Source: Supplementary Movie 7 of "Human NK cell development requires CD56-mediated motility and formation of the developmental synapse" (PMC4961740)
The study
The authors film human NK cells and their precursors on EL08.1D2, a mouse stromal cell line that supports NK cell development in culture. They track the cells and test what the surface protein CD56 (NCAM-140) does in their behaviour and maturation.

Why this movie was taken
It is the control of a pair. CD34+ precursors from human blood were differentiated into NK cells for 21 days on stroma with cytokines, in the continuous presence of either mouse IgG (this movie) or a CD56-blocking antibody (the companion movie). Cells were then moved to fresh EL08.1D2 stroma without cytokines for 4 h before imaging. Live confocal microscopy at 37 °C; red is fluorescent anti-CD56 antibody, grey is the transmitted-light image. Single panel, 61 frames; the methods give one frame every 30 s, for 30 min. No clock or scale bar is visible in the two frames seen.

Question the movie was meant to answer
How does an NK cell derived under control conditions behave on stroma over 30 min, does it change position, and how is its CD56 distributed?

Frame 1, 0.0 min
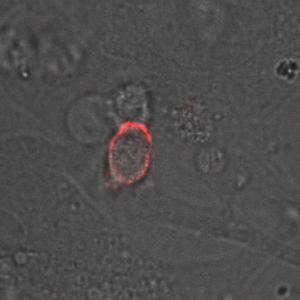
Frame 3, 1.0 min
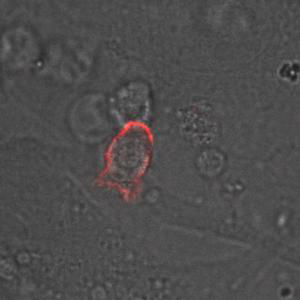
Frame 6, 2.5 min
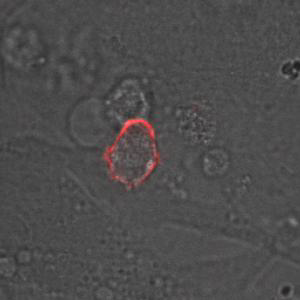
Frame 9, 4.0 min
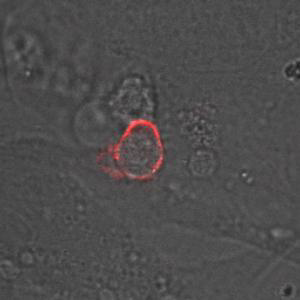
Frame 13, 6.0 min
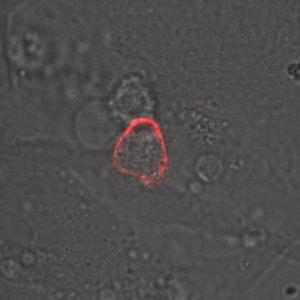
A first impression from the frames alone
The CD56 gradient becomes a sharp-edged domain during cycles of protrusion. Seen: early on, dense CD56 at the pole grades into the flanks. From about 24 min it is a thick crescent with abrupt ends on both shoulders, clearest at 28.0-30.0 min. The notes measure about 30% cap brightening and 20% flank dimming. Established: antibody crosslinking can cap lymphocyte surface proteins, and uropods can retain adhesion molecules through ezrin and myosin. Inference: CD56 may be moving from the flanks into a domain with a diffusion barrier or clustering threshold, and each extend-retract cycle might ratchet it rearward. Bleaching alone would not brighten the cap, but focus drift could.

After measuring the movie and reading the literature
CD56 cap brightens; edge sharpening not shown
In one tethered immune cell, a surface protein already gathered in a cap became brighter there over half an hour while the rest of the outline dimmed, but a sharper cap edge could not be shown beyond rising contrast, and the paper's own figure labels this cell as antibody-treated rather than as the control.

This report rests on 1 cell in 1 movie, in one plane, with a clipped display. The tests that would settle cause (Fab or tagged CD56, z-stacks, unclipped data, FRAP) cannot be run from the file.

An NK cell sits against a granular, CD56-negative neighbour for 30 min, extending and retracting protrusions at its free end. The first reader saw a graded CD56 pole become a sharp-edged domain.

The growing polarity is real in the pixels. Cap signal rises 38%, flank signal falls 31%, and flank/cap halves from 0.49 to 0.24, on both sides and in 36 of 36 frames from frame 26 on. The trend is smooth from the first minutes, without onset at 24 min.

Sharpening is not shown. Normalised edge width does not narrow on either shoulder, and abrupt shoulders already appear in the first frames. Two measurements limit that negative. Injected sharpening from a 2 px blur is missed, so modest sharpening could hide. And the distance between two fixed brightness levels fell from 9.3 to 3.6 px where contrast alone predicts 8.5 to 4.7 px: most of the change, not all. Near-saturated cap positions grow from 19% to 59%, which can also alter late edges. Of 13 protrusion events, the cap was higher 1 min later in 10, no more than chance allows (p=0.22), so no ratchet is seen.

Where the extra cap signal comes from is open. In-plane losses cover about a third. Fast cap and flank changes are uncorrelated, and cap brightness covaries weakly with a focus proxy (rho -0.30). Focus drift therefore remains a serious rival.

Of the 2 other CD56-stained movies opened, neither shows the trend, but neither is matched.

The paper changes the context. Labelled anti-CD56 was added 15 min before imaging, with no wash or Fab described. Fig. 7a shows this very field under 'Anti-CD56' and the field of the companion file under 'mIgG', the reverse of the movie legends. Fig. 7b, with less motile anti-CD56 cells, fits the figure. I found no correction. If the figure is right, this is not a control cell, and antibody-assisted capping is a leading but untested cause.

The authors already plot CD56 enrichment at contacts (Figs 2d, 3b); uropod CD56 and stable uropod caps of other proteins are known. What is left is one time course of an ordinary kind. The label conflict should be resolved with the authors before anyone uses this movie as a control.

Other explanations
1. Contact-driven enrichment at the developmental synapse without antibody help (about 0.25). For: cap faces the granular neighbour throughout; the paper plots CD56 higher at contacts (Fig. 2d, Fig. 3b). Against: the neighbour's identity and ligands are unknown; the paper gives no time course.
2. Focus or tilt drift as main cause (about 0.25). For: neighbour texture fell 13.0 to 11.6; after removing slow trends, cap brightness still covaries with it (rho -0.30, p=0.018); in-plane loss covers only a third of the cap gain. Against: no such link to body texture (rho -0.03) and none significant for flanks (rho 0.17, p=0.19); opposite trends in cap and flank.
3. Continuing antibody binding or retained dye as main cause (about 0.1). For: whole rim +9%; s9 total about +15%. Against: uniform labelling would not dim the flanks.
4. Photobleaching: may contribute to flank dimming, cannot brighten the cap.
5. Newly formed barrier, clustering threshold or protrusion ratchet (about 0.05). For: residual fixed-level narrowing. Against: no normalised narrowing, no onset, 13 events show no excess gain. A barrier present from the start is not excluded.
Probabilities 1-3 and the antibody reading refer to the main cause of the filling. Also against direct flank-to-cap transfer: fast changes in cap and flank are uncorrelated (rho 0.03).

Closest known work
Nearest: PMC4961740 (source, opened): same CD56 enrichment at the attached pole, Fig. 2d and 3b. Left as new: the 30 min rise in one cell.
PMC7358009 (opened in passages): CD56 in the uropod of migrating NK cells and a pool at the lytic synapse, fixed cells; no progressive cap or edge in those passages.
PMC3131241 (opened in passages): stable, almost immobile flotillin caps at T-cell uropods with PSGL-1 and ERM, by FRAP; different protein.
PMC2671458 (opened in passages): flotillin and PSGL-1 capping, then uropod accumulation, in neutrophils. Its reference list gives Seveau 1997, titled as CD43 redistribution to uropods by antibody crosslinking (title only, not read).
PMC3619129 (abstract only): ERM and flotillins in uropod recruitment of PSGL-1.
A search for a correction of the source paper found none; PMC titles and abstracts only.

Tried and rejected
Mask-opening segmentation failed in 15 of 61 frames; replaced by circular path tracing, overlays checked. Normalised edge-width tests found no narrowing, but injected blur shows they miss changes of 2 px and partly 4 px. Fixed-level distance found narrowing; the contrast-only null reproduces about two thirds. The 70-30% values of the second block in a check are noisy (about 10 px). Ratchet: no correlation and 13 events at chance. Debris specks were unusable as a bleaching or focus reference. CD56 toward the leading side in s9 (median alignment 0.95 in faster frames) noted, not pursued.

